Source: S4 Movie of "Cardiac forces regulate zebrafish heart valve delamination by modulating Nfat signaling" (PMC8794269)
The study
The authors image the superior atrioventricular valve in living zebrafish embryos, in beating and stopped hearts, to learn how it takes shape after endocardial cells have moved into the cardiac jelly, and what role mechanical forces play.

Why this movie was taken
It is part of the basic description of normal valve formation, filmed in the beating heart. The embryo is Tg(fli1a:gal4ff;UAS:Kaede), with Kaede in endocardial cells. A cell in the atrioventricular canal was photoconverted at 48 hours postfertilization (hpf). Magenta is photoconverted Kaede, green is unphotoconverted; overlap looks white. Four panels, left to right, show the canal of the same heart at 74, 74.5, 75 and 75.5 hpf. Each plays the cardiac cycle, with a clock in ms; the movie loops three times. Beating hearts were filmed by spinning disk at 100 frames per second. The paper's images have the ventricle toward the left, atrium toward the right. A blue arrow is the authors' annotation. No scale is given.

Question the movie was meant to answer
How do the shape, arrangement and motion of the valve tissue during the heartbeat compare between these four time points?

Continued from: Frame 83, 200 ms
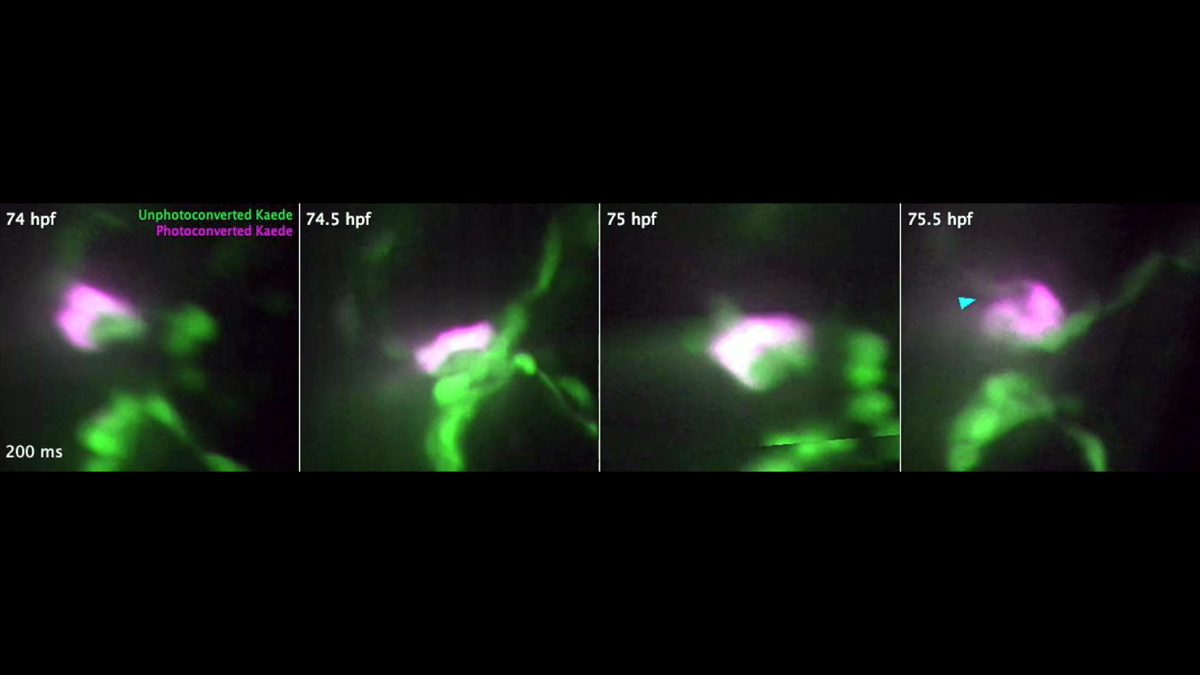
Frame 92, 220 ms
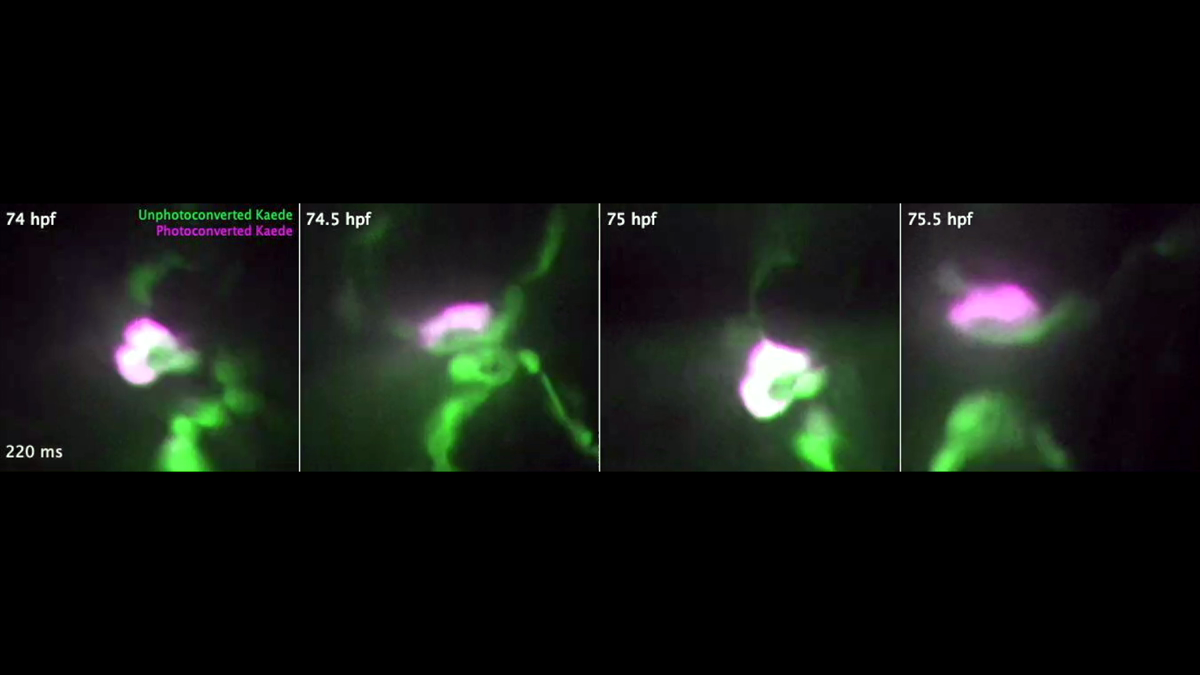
At 74 hpf the superior valve makes the swing already seen at the other three time points. Its cushion turns into the lumen and toward the atrium, with marked cells wrapped around the ventricular side of an unconverted core and the inferior endocardium rising on the atrial side. At 75 hpf, further into this motion, the cushion rounds into a similar cup and the inferior wall arrives just beneath it, so the canal is nearly shut. Atrial contraction followed by slowing or reversing flow would probably carry the tissue this way. The swing is therefore shared by all four ages, at different clock times.

At 75.5 hpf the rounded fold is replaced, in the last 10 ms, by a flatter, longer layer without hollow or arrow while the canal stays wide. This layer matches its own form at 0 ms almost exactly, as the 75 hpf cup also does, so both recordings have probably restarted a stored cycle of about 220 ms. The sudden flattening then crosses that join and says little about how the hollow is lost.

At 74.5 hpf the inferior endocardium thins and partly pulls away from the cushion, consistent with unloading.

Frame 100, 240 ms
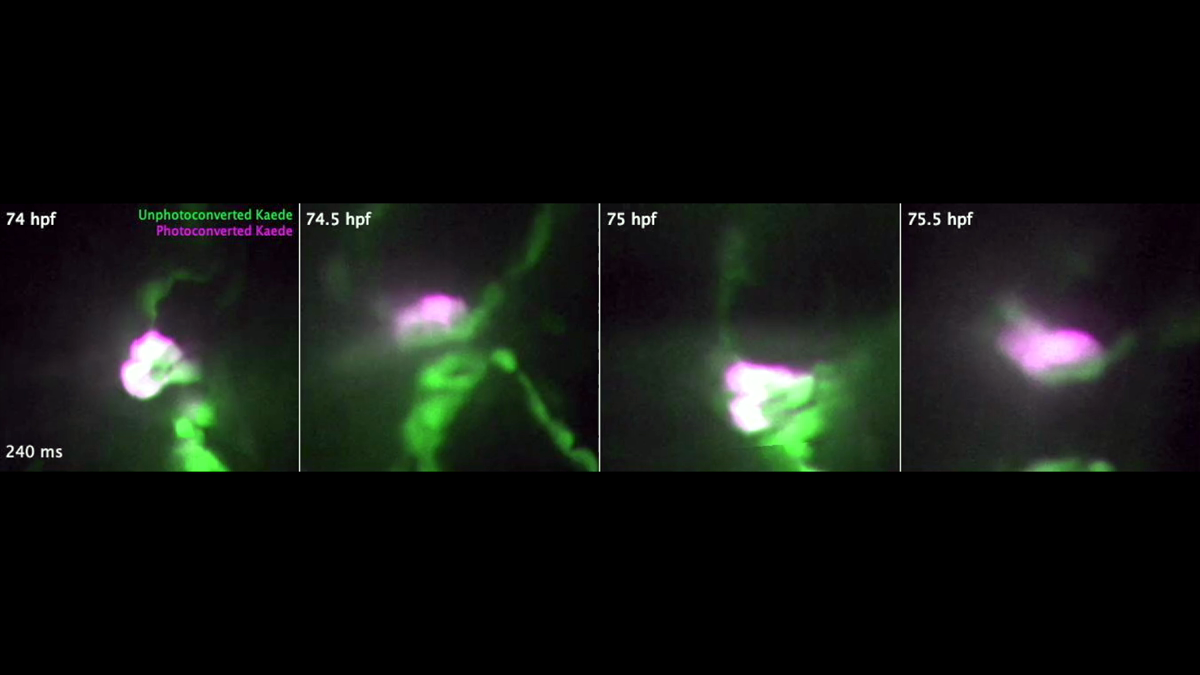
The 75 and 75.5 hpf valves now show nothing new: their tissue matches 10 and then 20 ms down to fine detail, so a stored cycle of about 220 ms is playing again rather than a second recorded beat. At 75.5 hpf the superior cushion again swings toward the atrium while the inferior endocardium drops away. The marked layer draws out over its unconverted lumen-facing layer by 230 ms, then shortens by 240 ms, with its ventricular end trailing. Atrial contraction may be pulling on the open canal, though blur may exaggerate the stretch.

At 75 hpf the canal closes. The inferior endocardium reaches the cushion by 230 ms, and the cup then begins to flatten toward the atrium, leaving only narrow slits inside it and against the opposite wall. The swing's cup therefore passes directly into the compressed form seen at the start.

At 74.5 hpf the canal opens, as the inferior wall separates from the cushion and moves toward the ventricle. At 74 hpf, by contrast, the inferior wall draws in beneath the cushion's atrial end; closure is near but incomplete, so this valve has not quite returned to its starting state.

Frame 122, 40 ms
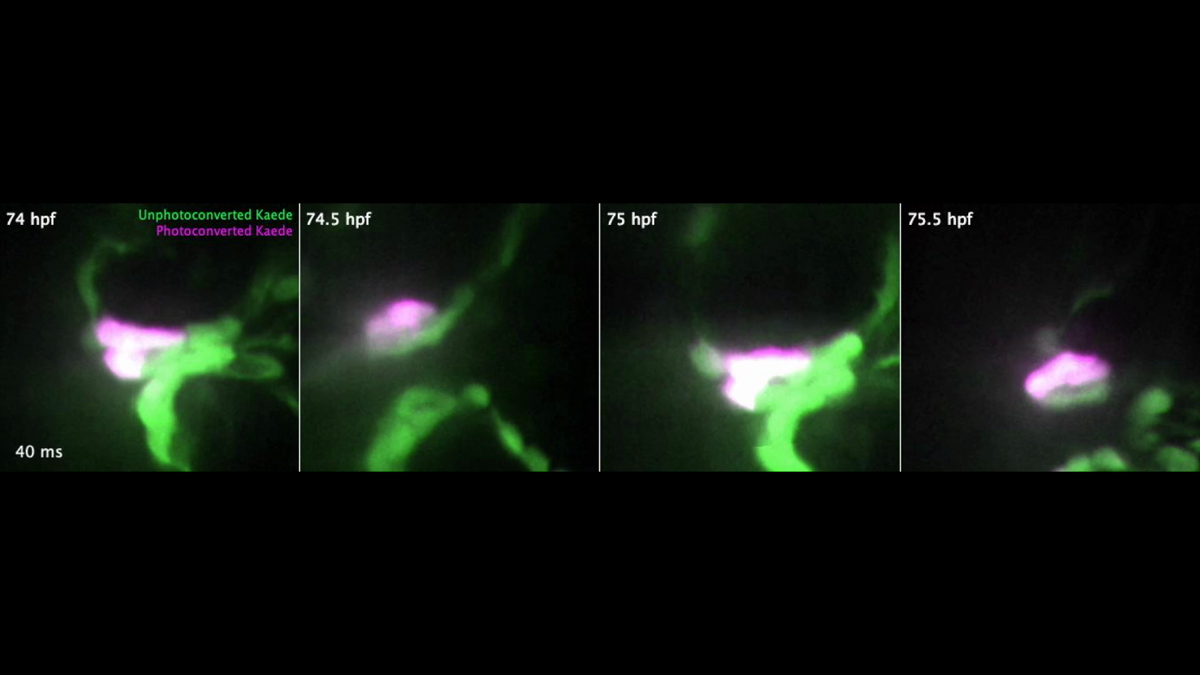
The movie has looped, so these 40 ms replay the recorded motion and cannot show that successive beats are alike. At 75 and 75.5 hpf the tissue seems to jump backwards at the restart, which is an editing seam rather than recoil: those stored cycles last about 220 ms and had already begun again before the clock reset.

The other two recordings run a little longer. At 74.5 hpf the valve at 230 ms stands just before its 0 ms position and at 240 ms just beyond it, and at 74 hpf the near-closed canal passes smoothly into closure, suggesting cycles of about 230–240 and 250 ms.

The replay supports one reading: at 74 and 75 hpf, the cup-shaped cushion produced by the swing meets the inferior endocardium, then flattens and spreads toward the atrium as the pocket inside its unconverted core narrows, probably under closing pressure. At 75.5 hpf the open cushion swings toward the atrium with its two layers intact, while the 74.5 hpf canal widens.

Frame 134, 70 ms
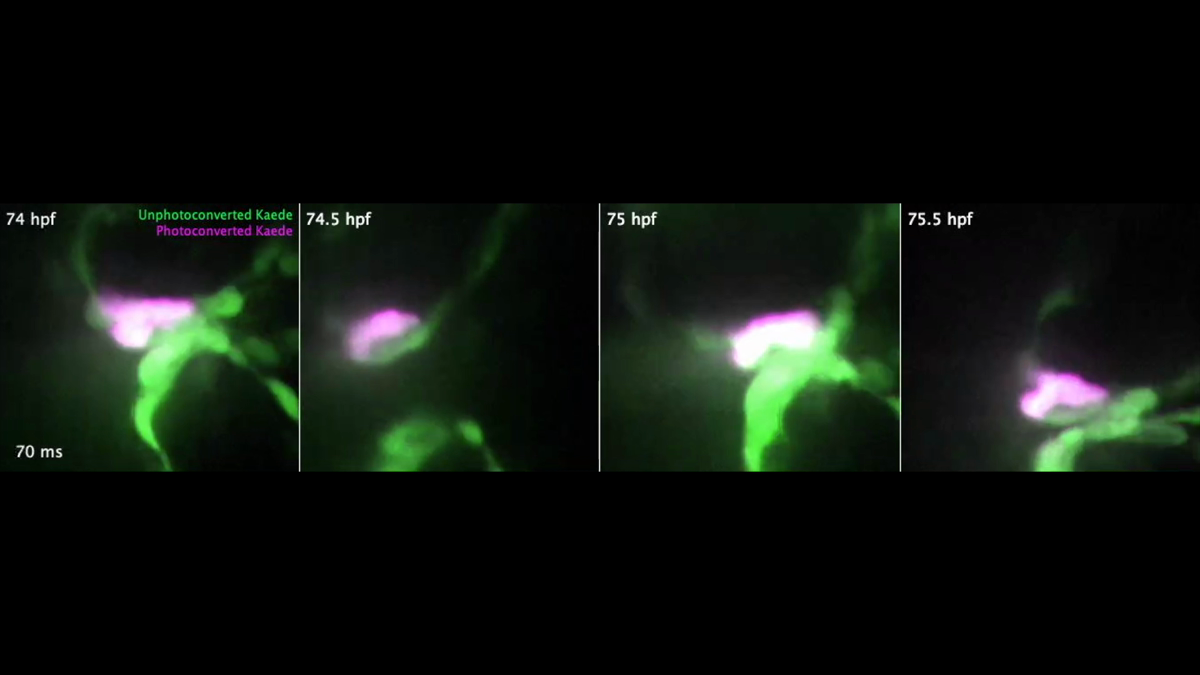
The replayed interval shows sealing and early unloading again, so it checks the earlier reading but adds no new beat. At 75 hpf the last small gap between the marked mass and the unconverted endocardium disappears by 50 ms. Only after that does the mass tilt and shift toward the atrium, while the inferior endocardium thins into a tapering strand by 70 ms. Compression therefore seems to peak near 50 ms, and the soft tissue keeps its contact as the canal moves, probably as closing load falls. The jelly-facing rim keeps mostly converted signal, while the lumen side shows overlap; the layers may be pressed together there, though bright signal could hide the boundary. At 74 hpf the same thinning is milder.

At 75.5 hpf the inferior endocardium again sweeps in from the atrial side and meets the unconverted lumen-facing layer, so the marked cells back the contact surface here rather than forming it. At 74.5 hpf the inferior wall recedes and the cushion dips toward the ventricle, keeping the canal open.

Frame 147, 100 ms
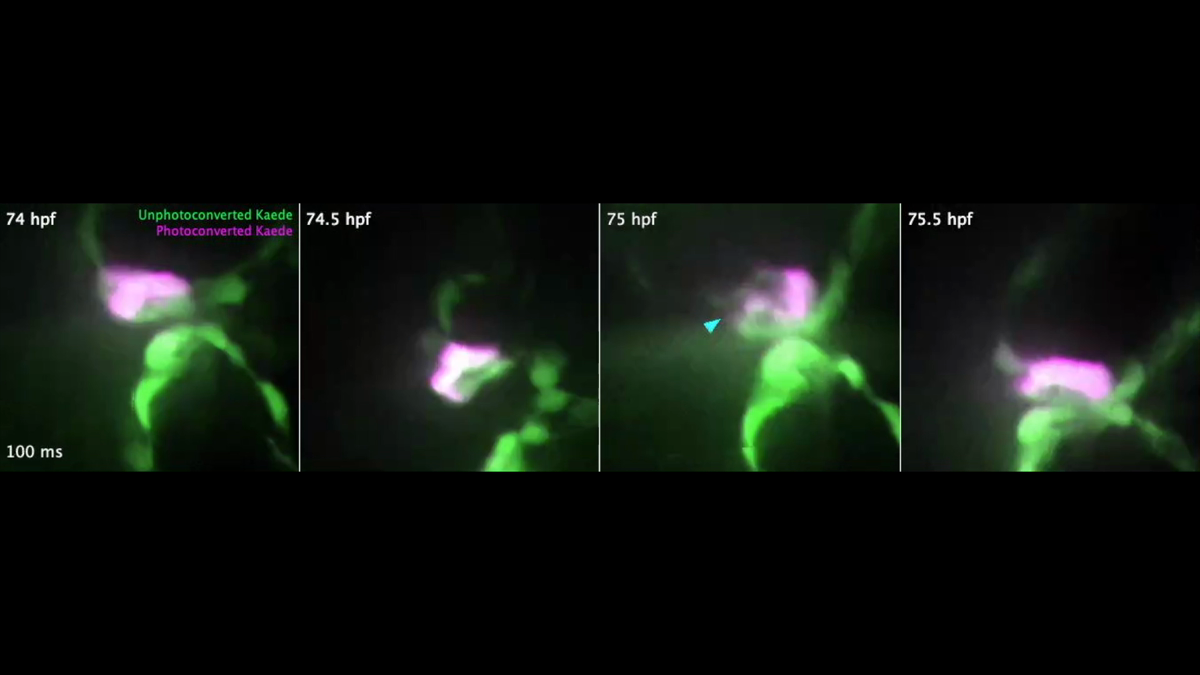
The 75 hpf valve opens internally in a sudden step as it unloads, whereas the 74 hpf valve loosens gradually; this is still the replayed cycle. At 75 hpf the marked mass is solid through 80 ms, with only the small pocket back at its lumen-facing boundary. By 90 ms a larger hollow has opened on its jelly side, beside the arrow. Both spaces exist while the superior tissue still touches the inferior endocardium, so the tissue opens before the walls part. Elastic recoil is plausible, as is fluid entering from the ventricular side, but marked signal on that side weakens just as abruptly, so those cells may have left focus. At 74 hpf a gap to the inferior wall widens steadily instead.

At 74.5 hpf the cushion bends as it swings: between 80 and 100 ms the marked layer changes from a smooth cap to an angled sheet around the unconverted layer. A soft cushion pulled toward the atrium and turned by slowing or reversing flow would probably do this. At 75.5 hpf the sealed marked layer lengthens along its contact.

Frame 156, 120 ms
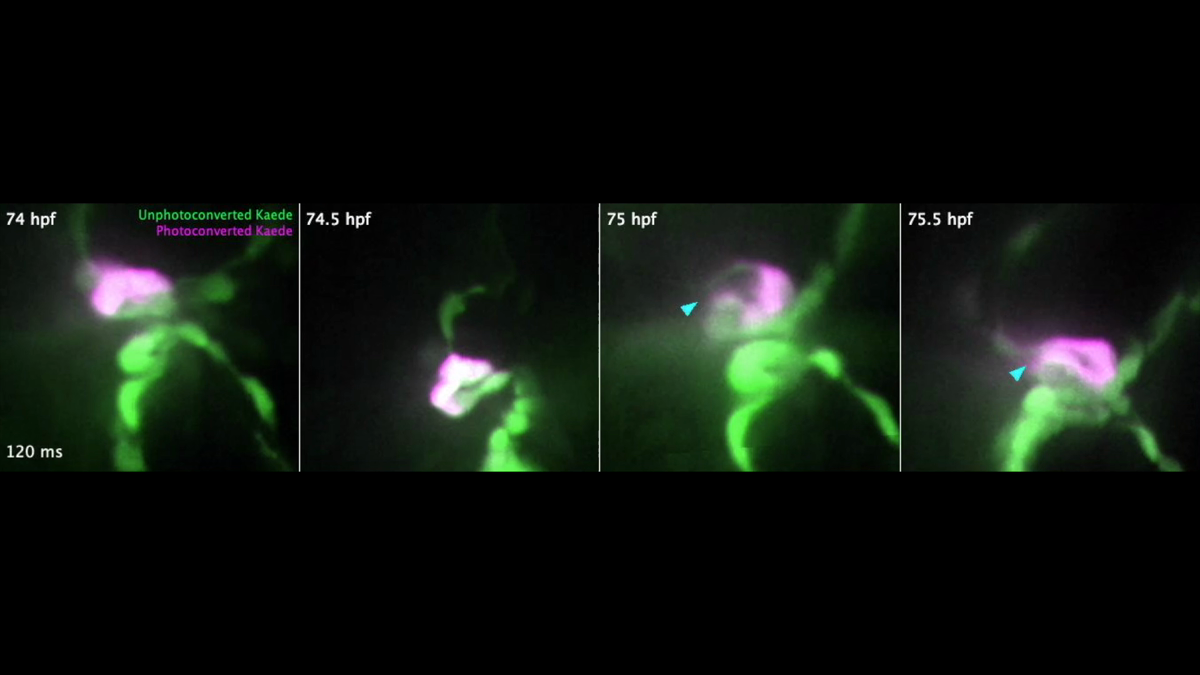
At both ages that form a jelly-side hollow, it opens before the walls part. At 75 hpf the hollow is already present at 100 ms, while the superior tissue still rests on the inferior endocardium. A dark line between them becomes distinct only at 110–120 ms, as both walls move toward the ventricle and the inferior mass rounds up from its tapered shape. At 75.5 hpf the marked layer is solid at 110 ms and split by 120 ms, with the canal still closed; the first pass showed it part after about 150 ms. The shared order, with a lag of roughly 30 ms, places the hollow late in the closed phase. That timing fits recoil as load falls, but also ventricular fluid pressing into a mouth that faces the ventricle, and nothing here separates them. The 75.5 hpf inferior endocardium also becomes hazier, so tissue moving through focus may contribute.

At 74.5 hpf the inferior endocardium approaches a nearly stationary cushion, so the inferior side does most of the closing here. At 74 hpf both walls shift toward the ventricle, still separated and without a hollow.

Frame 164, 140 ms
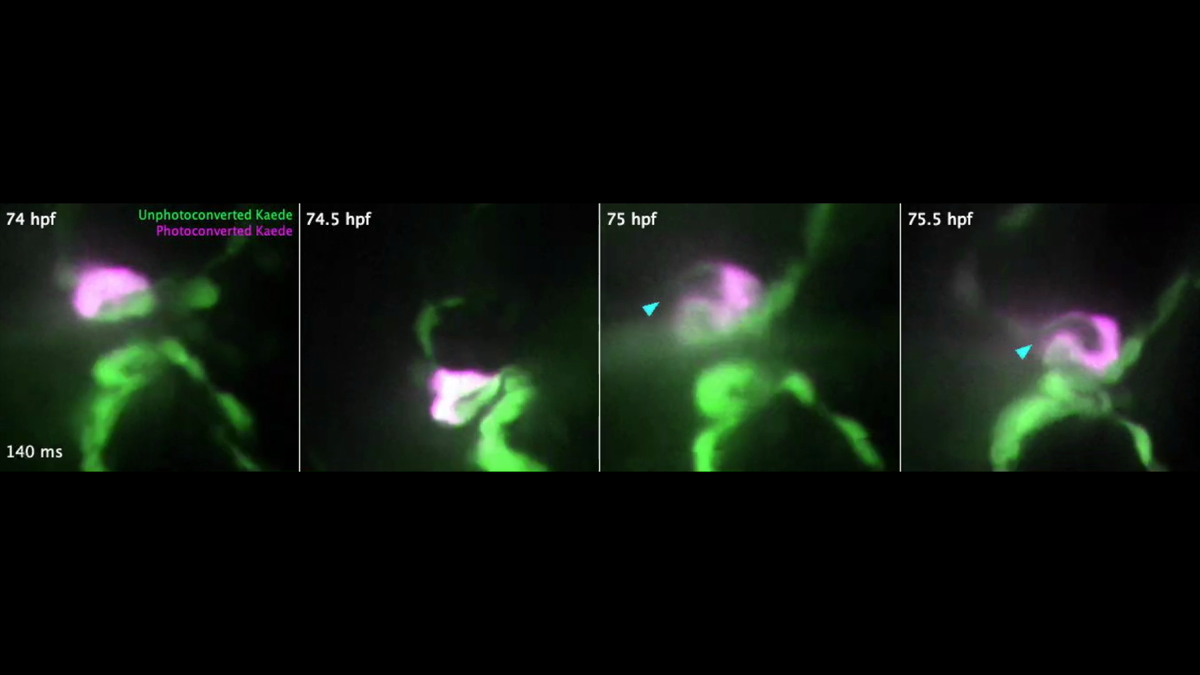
The inferior endocardium seems to recoil along with the superior valve as the 75 hpf canal opens. Its rounded mass is itself folded, and the small cleft on its atrial side enlarges by 140 ms while the mass shrinks, so both sides of the canal probably lose compression, though a focal shift could also widen the cleft. The walls part mainly after 130 ms, yet the superior hollow barely changes, so it had already opened before the lumen widened.

At 75.5 hpf the narrow hollow becomes a wider hook open toward the ventricle, while the inferior endocardium still touches the valve. The marked tissue now forms the lower limb and the atrial bend, and only a thin, weakly marked roof lies against the canal wall, bringing the tissue close to the 75 hpf form.

At 74.5 hpf the inferior endocardium sweeps up the cushion's atrial side, leaving only a thin gap. The slit between the cushion's two layers narrows before the walls fully meet, perhaps squeezed by fluid pressure in the closing canal. At 74 hpf the gap widens with little change in cushion shape.

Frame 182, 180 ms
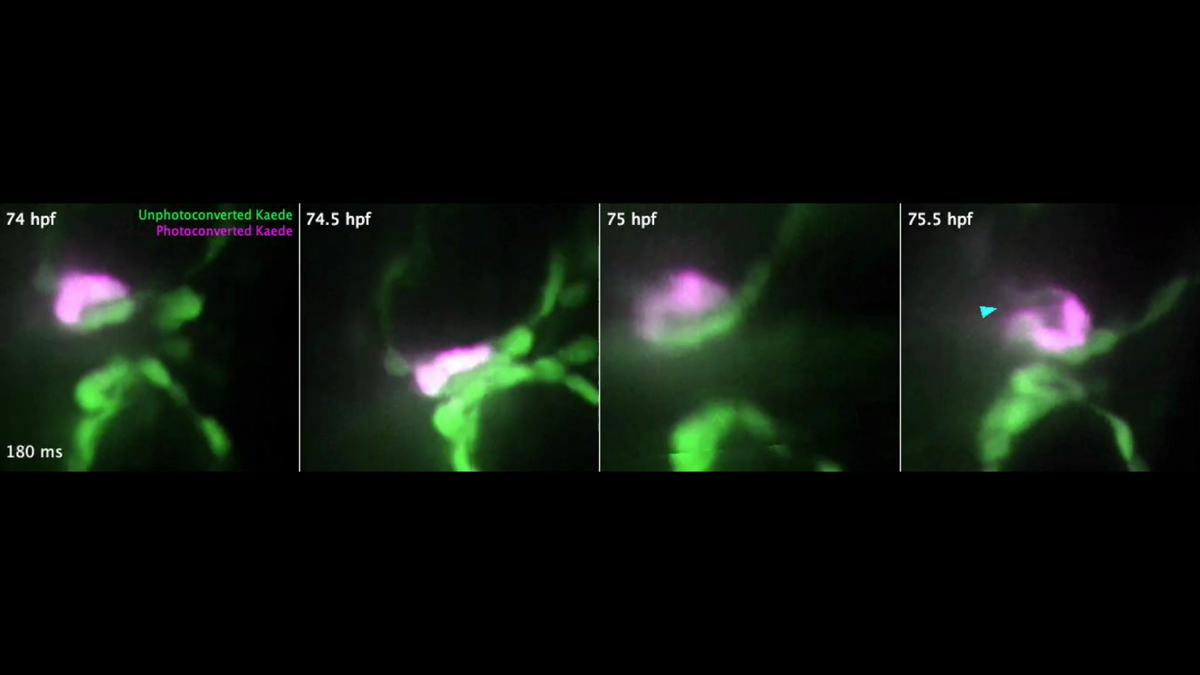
Closure at 74.5 hpf happens in two steps, contact first and deformation second. The inferior endocardium narrows the remaining gap by 150 ms and seals it by 160 ms, while the marked layer is still a thick block. Only then, mostly from 160 to 180 ms, does that layer thin into an oblique strip as the inferior endocardium spreads along its unconverted lumen-facing side and atrial-side endocardium enters view. That order fits soft tissue flattened by load after sealing, probably closing pressure, though tissue tilting through focus could also thin it.

At 75 hpf the pocket is already fading by 150–160 ms, before the inferior wall withdraws farthest between 170 and 180 ms. Wide opening therefore doesn't explain the start of its loss, which weakens my stretching idea; the fold may refill, collapse or leave focus as it moves toward the ventricle. The 75.5 hpf fold makes a similar ventricular shift yet keeps its hollow as a gap opens beneath it. At 74 hpf opening continues gradually.

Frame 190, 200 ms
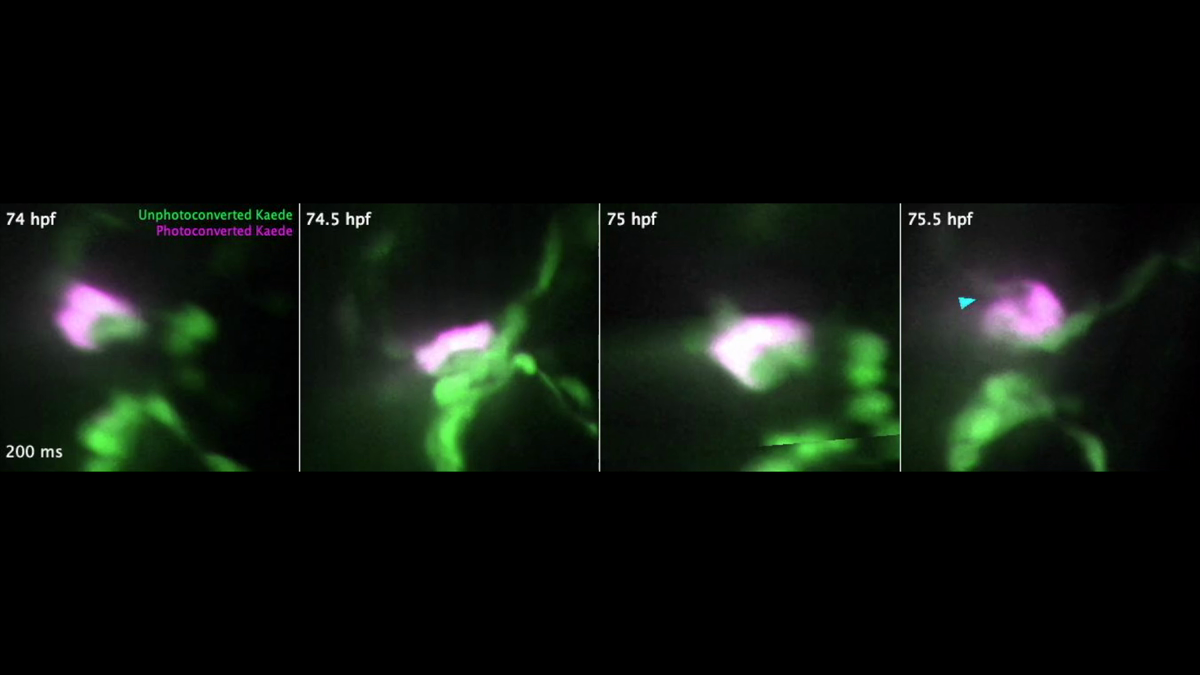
The 75 hpf valve swings in two steps, both within this 20 ms of the replayed cycle. By 190 ms the cushion has been carried toward the atrium and drawn into a blurred wedge while the inferior wall drops further away. By 200 ms it has turned down into the lumen as a rounded cup, with marked cells capping the ventricular tip and unconverted cells on the atrial side. Because the first step happens as the canal widens, atrial contraction pulling on it probably starts the motion; slowing or reversing inflow fits the turn better. A registration seam crosses the inferior wall, so its exact path is uncertain.

At 75.5 hpf the hollow refills while the fold stays rounded and the gap beneath widens only modestly, so stretching is not needed to lose it. At 74.5 hpf the atrial-side inferior endocardium thins to a strand before contact breaks, as at 75 hpf. At 74 hpf the cushion reverses toward the atrium after 190 ms.

